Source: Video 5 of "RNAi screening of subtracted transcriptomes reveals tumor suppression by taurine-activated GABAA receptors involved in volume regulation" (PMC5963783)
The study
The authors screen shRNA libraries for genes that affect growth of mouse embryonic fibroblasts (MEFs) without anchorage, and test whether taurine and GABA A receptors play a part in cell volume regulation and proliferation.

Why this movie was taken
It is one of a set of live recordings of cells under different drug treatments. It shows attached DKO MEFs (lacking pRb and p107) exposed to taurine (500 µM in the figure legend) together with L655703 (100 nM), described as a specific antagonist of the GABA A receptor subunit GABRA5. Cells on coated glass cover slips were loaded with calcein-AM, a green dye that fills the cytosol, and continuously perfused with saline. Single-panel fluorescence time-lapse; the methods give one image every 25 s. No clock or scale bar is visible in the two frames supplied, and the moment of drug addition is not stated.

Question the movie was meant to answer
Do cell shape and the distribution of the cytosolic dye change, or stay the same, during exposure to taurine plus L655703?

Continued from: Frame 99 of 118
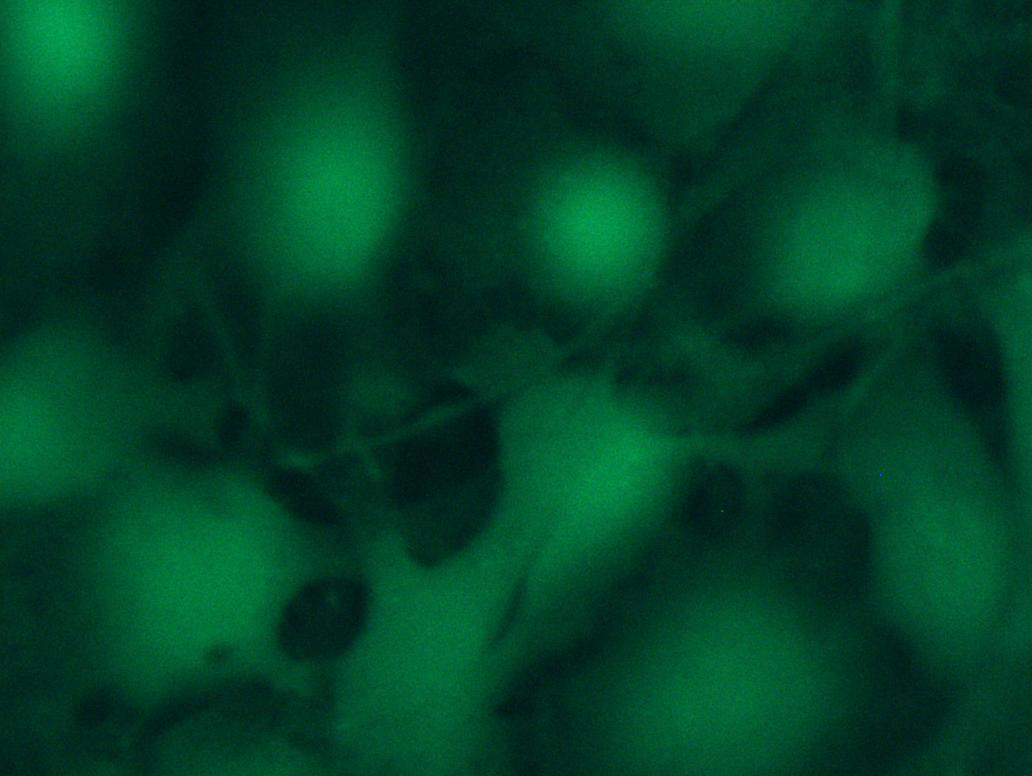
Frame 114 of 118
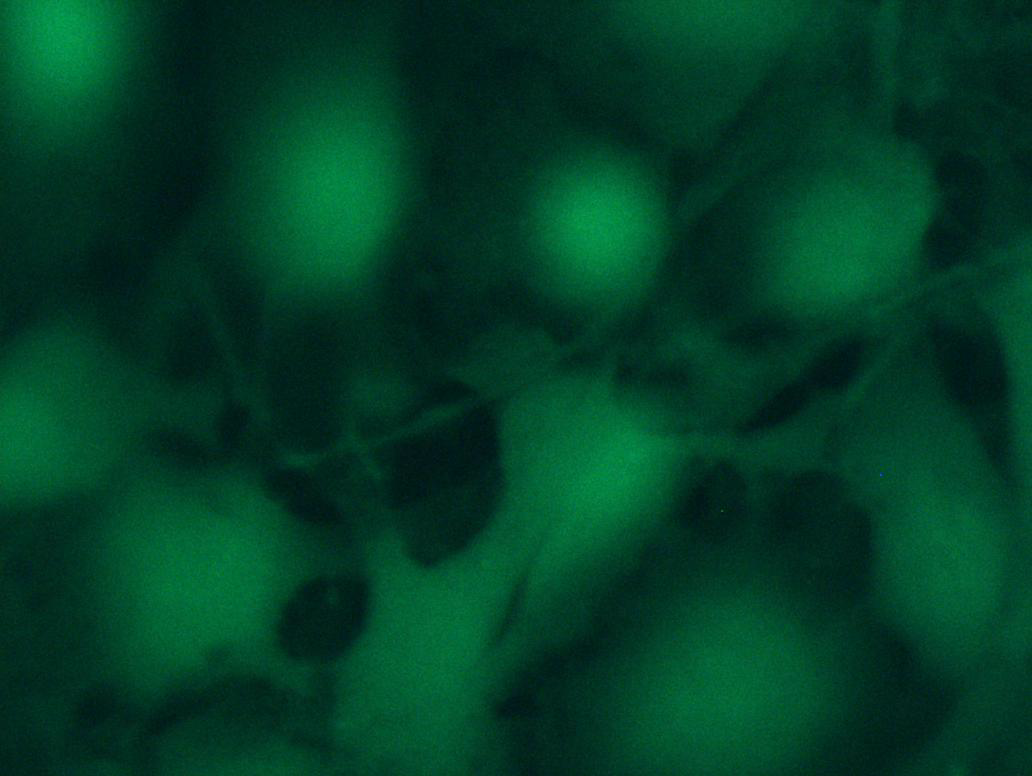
The left-hand fibroblast goes on losing calcein over roughly another six minutes. Its body dims by about 10% and its lamella by more, while other cells lose about 3 to 4%. A faint sheet across the lower part of the central gap fades in step with that lamella, so it is probably an extension of the same cell, and this gap is not wholly empty. The cell keeps its attachment and outline and forms no bleb. Gradual leakage or export of dye is therefore more likely than rupture, which should empty a cell much faster.

A small dye-poor spot near this cell's lower margin stands out less, mainly because the cytoplasm around it is losing calcein; the spot itself does not clearly fill. The larger oval beside it stays sharp.

The other fibroblasts still hold their overall volume and attachment, about 47 minutes in all if every 25 s image is kept, and the compact cell stays round and undivided. Dye loss confined to one cell argues against a shared osmotic response. It could be a weak taurine effect that escaped GABRA5 suppression, or unrelated damage. The layer's stability remains consistent with GABRA5 antagonism, without proving it.

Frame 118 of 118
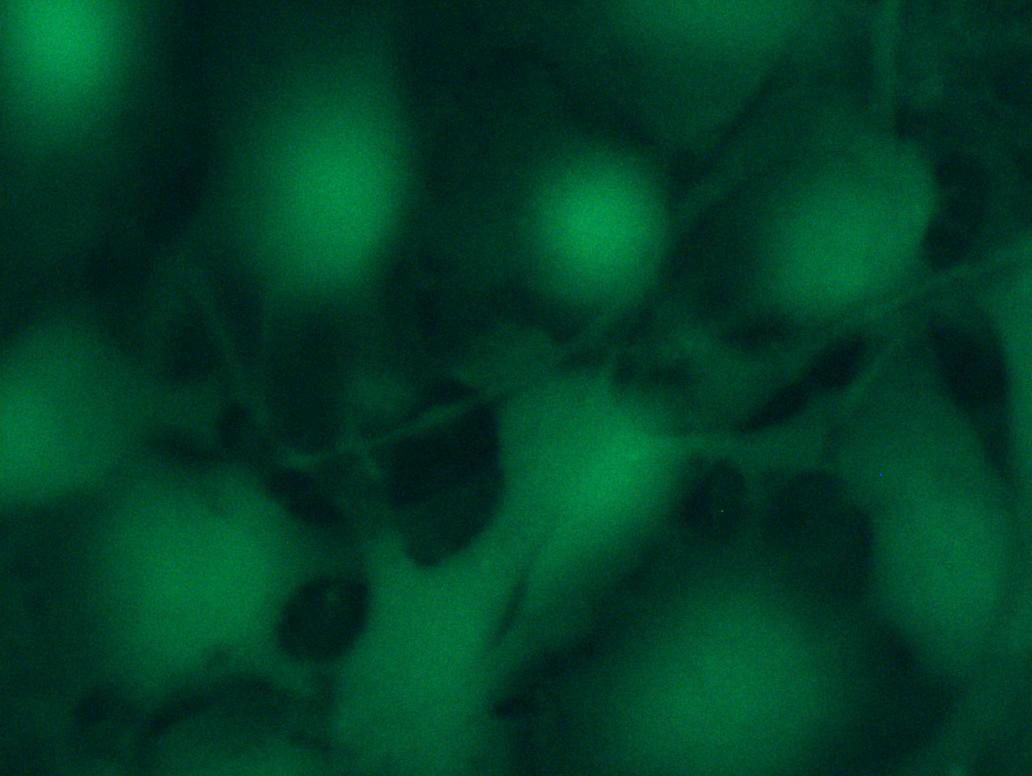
The fibroblasts end the recording in the same shape, with no swelling, blebbing, division or detachment over these last 100 s or so, about 49 minutes in all if every 25 s image is kept. The gaps and bridging process persist, and the compact cell stays round.

The left-hand cell is the exception in dye, not in shape. It loses about another 3% of its calcein while the others barely change. Over the last 14 minutes or so its body has dimmed by about 20% and its lamella by about a quarter, against about 6 to 7% on average in the other cells. Its membrane is probably letting calcein out, or transporters are exporting it, faster than in its neighbours. The small dye-poor spot at its lower margin is still faintly visible.

For the movie's question, cell shape stays essentially the same, and dye distribution changes clearly in only this one cell. In the rest, ion, osmolyte and water fluxes were probably near balance, as expected if L655703 suppresses a GABRA5-dependent taurine response. Proving that would need a known addition time and a volume measure more sensitive than these blurred cell bodies.

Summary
These fibroblasts keep their volume by balancing ion, osmolyte and water fluxes. Taurine could disturb that balance through sodium-coupled uptake or, if it opens GABRA5-containing channels, through chloride flow accompanied by a cation; L655703 should reduce the second route. Over about 49 minutes, if every 25 s image is kept, the cells show no clear swelling, shrinkage, blebbing, division or detachment. Cell bodies, dye-free ovals and the central bridging process persist from frame 1 through frames 25 (10 min), 70 (29 min), 84 (35 min) and 118 (49 min). Most cell bodies lose about 16 to 30% of their calcein signal, mostly slowly and together, as photobleaching would do. All cells also dim in single steps of about 3 to 5% between frames 24 and 25 and between frames 83 and 84, where fine processes sharpen; the recording was probably paused and refocused there, so true times may be longer. The one clear biological change begins at about frame 83: the left-hand cell alone starts losing calcein faster. By frame 118 its body has dimmed by about 20% and its lamella by about a quarter, against about 6 to 7% on average in the others, without a bleb or loss of attachment.

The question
Cell shape stays essentially the same; frames 1, 25, 70, 84 and 118 show the same outlines, gaps and bridging process. Calcein distribution also holds, except in the left-hand cell. Companion recordings show what a response looks like: attached DKO cells given taurine alone (S2), muscimol (S3) or hyposmotic shock (S1) put out large spherical blebs and then lose most of their calcein. Under taurine alone the first clear bleb comes at frame 97, about 40 minutes at 25 s per image. With L655703 no bleb appears by frame 118, and cells given taurine with Gabazine (S4) also show none and fade by a similar 24%. In mouse cerebellar granule cells, taurine half-activates GABA A receptors at 116 µM [PMC10752957], so 500 µM should suffice if these receptors are similar. The comparison supports L655703 suppressing a GABRA5-dependent response. It does not prove it: each recording shows one field, addition times are unknown, small volume changes would be missed in blurred cell bodies, and L-655,708, if that is the drug, is a partial inverse agonist reported to be selective for α5 below 20 nM [PMC2814005], while 100 nM was used.

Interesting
1. The left-hand cell loses calcein while its neighbours do not. Its start coincides, within a few frames, with the interruption at frames 83 to 84, but nothing shows that a solution changed then. Leakage or export could explain it; bleaching alone would not single out one cell, and neighbours do not brighten as transfer would predict. It may be a partial taurine response or chance damage. I am confident of the loss, not of its cause. A membrane-impermeant DNA dye in the perfusate, and an inhibitor of dye export, would separate leak from transport.

2. A faint sheet in the lower part of the central gap dims in step with the left-hand cell's lamella, so it is probably part of that cell. The thin process spanning the gap does not clearly dim with them, so it probably belongs to another cell, though changing focus weakens this. It could be a stable filopodium or a retraction fibre. Membrane and actin labels, plus bleaching one cell and watching the process, would tell. The small dye-poor spot in the left-hand cell loses contrast late mainly because its surroundings dim.

3. The compact cell stays round for 49 minutes without dividing, despite lacking pRb and p107. It may be weakly spread or delayed in mitosis; I lean weakly toward poor spreading. A live DNA label and an adhesion marker would test this.

